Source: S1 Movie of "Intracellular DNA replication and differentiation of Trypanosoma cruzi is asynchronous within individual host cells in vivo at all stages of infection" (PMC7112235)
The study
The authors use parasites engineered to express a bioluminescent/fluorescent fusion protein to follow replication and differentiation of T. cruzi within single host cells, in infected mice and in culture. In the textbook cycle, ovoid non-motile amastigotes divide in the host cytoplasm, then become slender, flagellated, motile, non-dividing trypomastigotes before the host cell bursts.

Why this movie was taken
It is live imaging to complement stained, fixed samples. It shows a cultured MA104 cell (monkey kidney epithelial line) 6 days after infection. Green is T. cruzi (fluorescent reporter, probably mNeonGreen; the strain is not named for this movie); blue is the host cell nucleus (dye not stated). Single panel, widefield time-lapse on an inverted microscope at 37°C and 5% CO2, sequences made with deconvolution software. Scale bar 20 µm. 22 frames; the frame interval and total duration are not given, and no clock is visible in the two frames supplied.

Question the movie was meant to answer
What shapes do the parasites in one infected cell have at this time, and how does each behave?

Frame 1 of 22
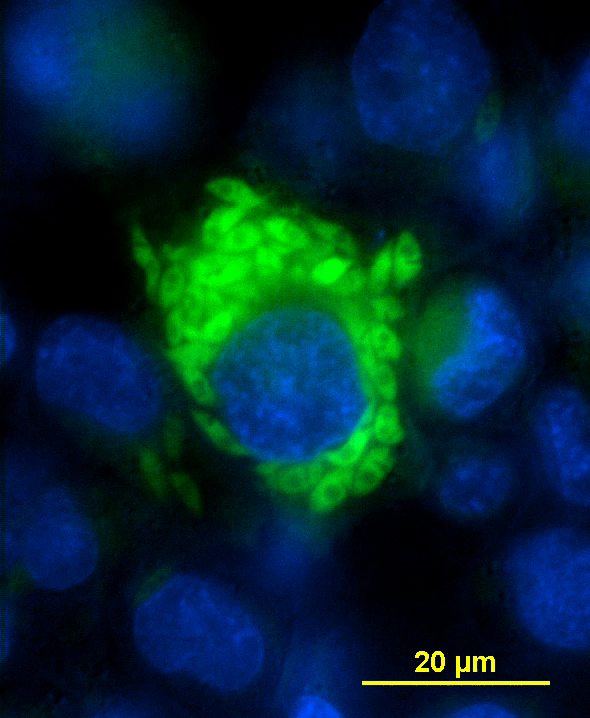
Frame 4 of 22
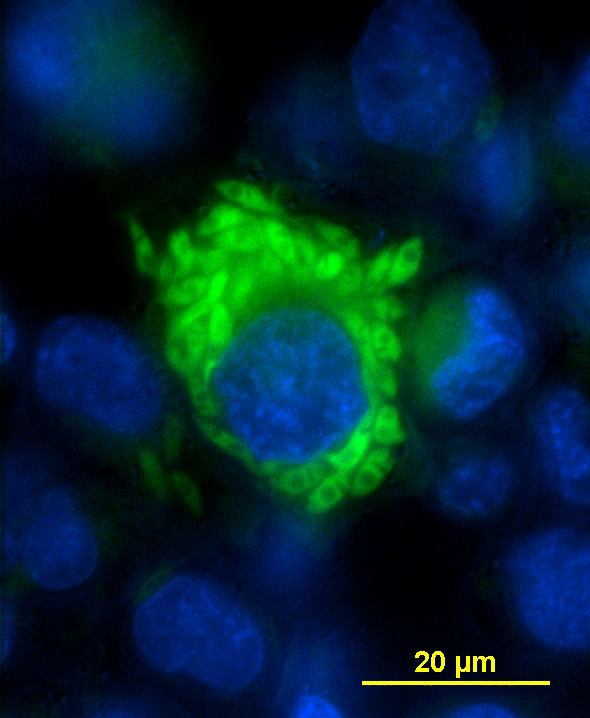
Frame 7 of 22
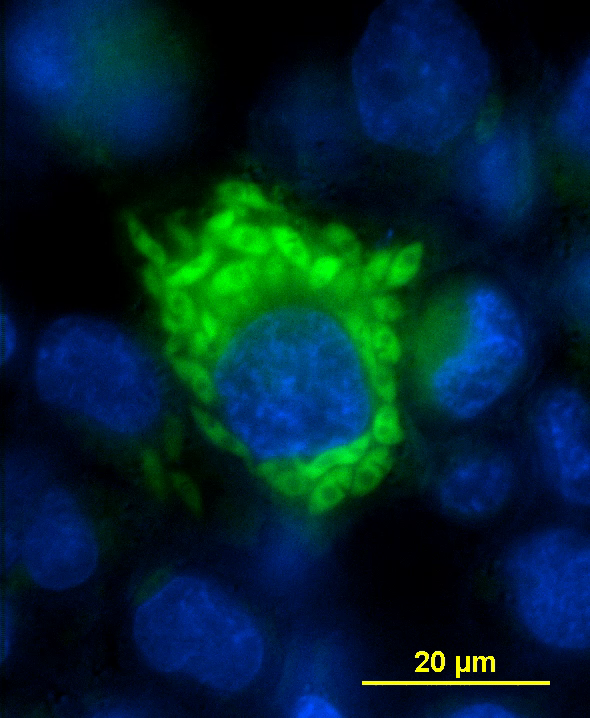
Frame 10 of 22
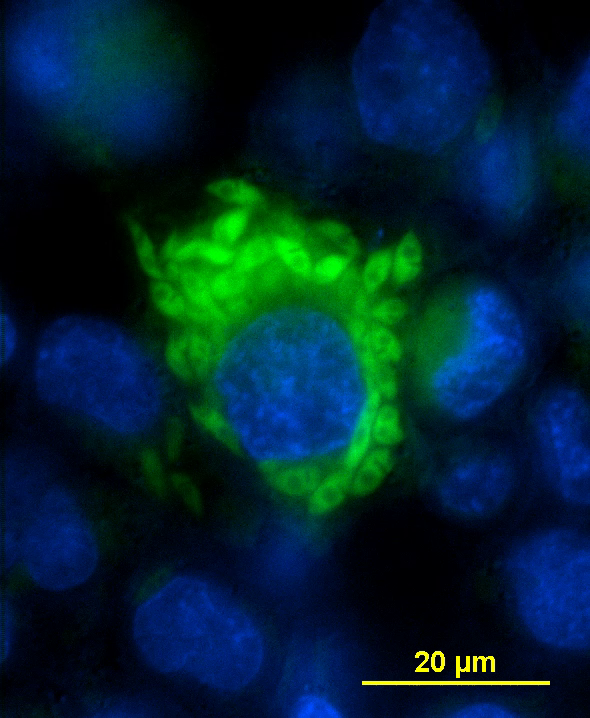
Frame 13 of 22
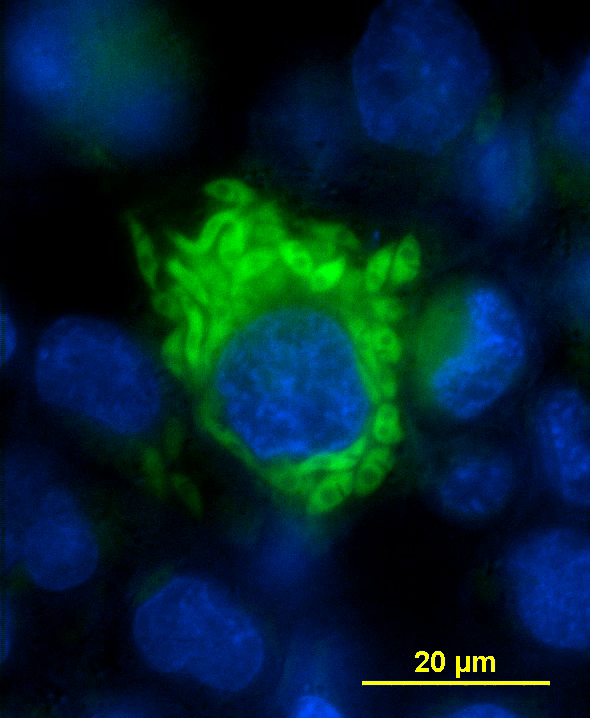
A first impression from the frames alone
A motile intracellular parasite appears to dent the host nucleus repeatedly, and the dent follows it. Seen: a slender parasite alternates between the nuclear corner (frames 1, 3, 9-10, 20) and the underside (frames 2, 5, 7-8, 12-14, 22). The nuclear edge is flattened where the parasite lies and rounds out after it leaves, while the chromatin pattern stays largely in register, so the deformation is local. Inference: the parasite pushes on the nucleus, which is compliant and partly elastic. Repeated loading could affect lamina, chromatin or mechanosensitive signalling before egress. Overlap of parasite signal with the nuclear edge, or the parasite filling an existing dent, could mimic part of this.

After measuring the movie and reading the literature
Moving parasites briefly dent their host's nucleus
In two living cells filled with the Chagas disease parasite, the edge of the cell's nucleus is pushed in by up to about one micrometre, in most cases (18 of 23 dents) where a parasite lies against it, though what causes the dents was not tested.

Late in infection this MA104 cell holds a packed rim of Trypanosoma cruzi around its nucleus. On the lower-right flank a slender parasite wriggles between the nucleus and a row of ovoid, nearly stationary parasites. The first reader proposed that it dents the nucleus and that the dent follows it.

Two limits come first. Cause could not be tested: there is no paralysed-parasite control, volume stack or clock. And the time-order test did not show the dent following: in this movie the nuclear shape matches the parasite in the same frame and in the next equally, and the previous one not at all. Recording green before blue would explain that, but channel order is not reported, and the second movie shows no offset.

The dents themselves are real. In the blue channel alone the nuclear outline switches between rounded and flattened or notched. That flank moves 0.9-1.2 µm, most of the remaining outline a half of that or less, and a nucleus beside an amastigote nest far less. Projected area varies by 0.7%, and the underside bulges when the corner is pushed in. Chromatin beneath the edge moves with it, less than the edge does. Drift is negligible, and colour crosstalk has the wrong sign.

The match with parasites is good but incomplete. Edge and parasite agree in space in 16 of 22 frames; most re-paired frames give 3-8. Of seven distinct dents on the named flank, only four have excess parasite signal outside them, including all three at the corner; three underside dents do not. Adding the left flank (3 of 3) and the second movie (11 of 13) gives 18 of 23 dents in two infected cells. The second movie's side with steady amastigotes shows none. There, at the upper right, parasite signal is low after every dent that ended in view (8 of 8). I judge pushing by moving parasites about 75% likely; the main rival is a dent made by the host cell, the packed cluster or an unseen parasite. Effects on lamina, DNA or signalling are untested.

The source paper uses these movies to show different parasite forms; S5 Fig, made from them, marks only parasites. The kind of event is known: PMC8560699 shows juxtanuclear T. cruzi deforming the host nuclear envelope in fixed cells at 4 hours, and PMC10909859 suggests such deformation as a source of DNA breaks. What I did not find is live, shifting, recovering dents late in infection. This modest addition rests on two cells; fast volumes with labelled lamin and paralysed parasites would test it.

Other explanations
1. Parasite slides into a dent made by something else (host cytoskeleton, out-of-plane or dim parasite, pressure of the packed cluster): about 20%. For: S1 lead of up to one frame; 5 of 23 dents without excess parasite signal. Against: matching changes at several angles; in S2 upper right the parasite signal is low after every dent that ended in view (8 of 8); little movement in nuclei without motile parasites.
2. Parasite signal masking the edge (crosstalk, codec): about 3%. Against: outside the nucleus blue rises weakly with green (r +0.1 to +0.2), the wrong sign; chromatin moves inside the nucleus.
3. Drift, focus or whole-nucleus rotation: about 2%. Against: drift at most 0.2 px, still far edge, projected area CV 0.7%.
4. Static indentation by packed amastigotes: probably present (steady scalloped edge, S2) but does not explain the changes.

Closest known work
Nearest, opened: PMC8560699: fixed confocal and TEM at 4 h after infection show a juxtanuclear T. cruzi with local host nuclear-envelope deformation, and propose that it alters chromatin and transcription. Same: local deformation by T. cruzi. Left as new: live, changing, recovering dents in late infection (day 6).
PMC10909859 (opened): same group; again reports parasites close to the nucleus with deformation and suggests it as a source of DNA breaks; no live imaging found by keyword.
PMC8262949 (opened): live imaging of highly motile intracellular trypomastigotes whose torsion is proposed to break the plasma membrane; passages on the nucleus concern staining, not shape.
PMC10128032 (opened): beating amastigote flagellum; no host-nucleus deformation found by keyword.
PMC8729778 (opened): host nucleus disintegrates at days 4-5; no reversible dents found.
PMC7002307 (abstract only): Theileria and host nuclear pores. PMC10120019 (abstract only): lipid droplets deform nuclei.

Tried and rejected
Radial tracking with a wrong nuclear centre (a check crashed) was discarded; half-maximum tracking gave jagged contours and was replaced by steepest-gradient tracking. The S2 amastigote-nest nucleus gives a tiny but formally significant correlation (r = -0.12 on 1-3 px of movement), and two control nuclei give positive r (0.24, 0.32) that hardly changes with time lag, so p values alone are not relied on. S1 left flank is only second-best of the circular shifts and its frame match at shift +1 (13) nearly equals same-frame (14). Blue/green residuals outside the nucleus did not settle channel order. In a check the dent threshold (4 px) and 'above-average' signal are coarse; several positive events are near zero (0.01, 0.12, 0.14). Force could not be estimated.

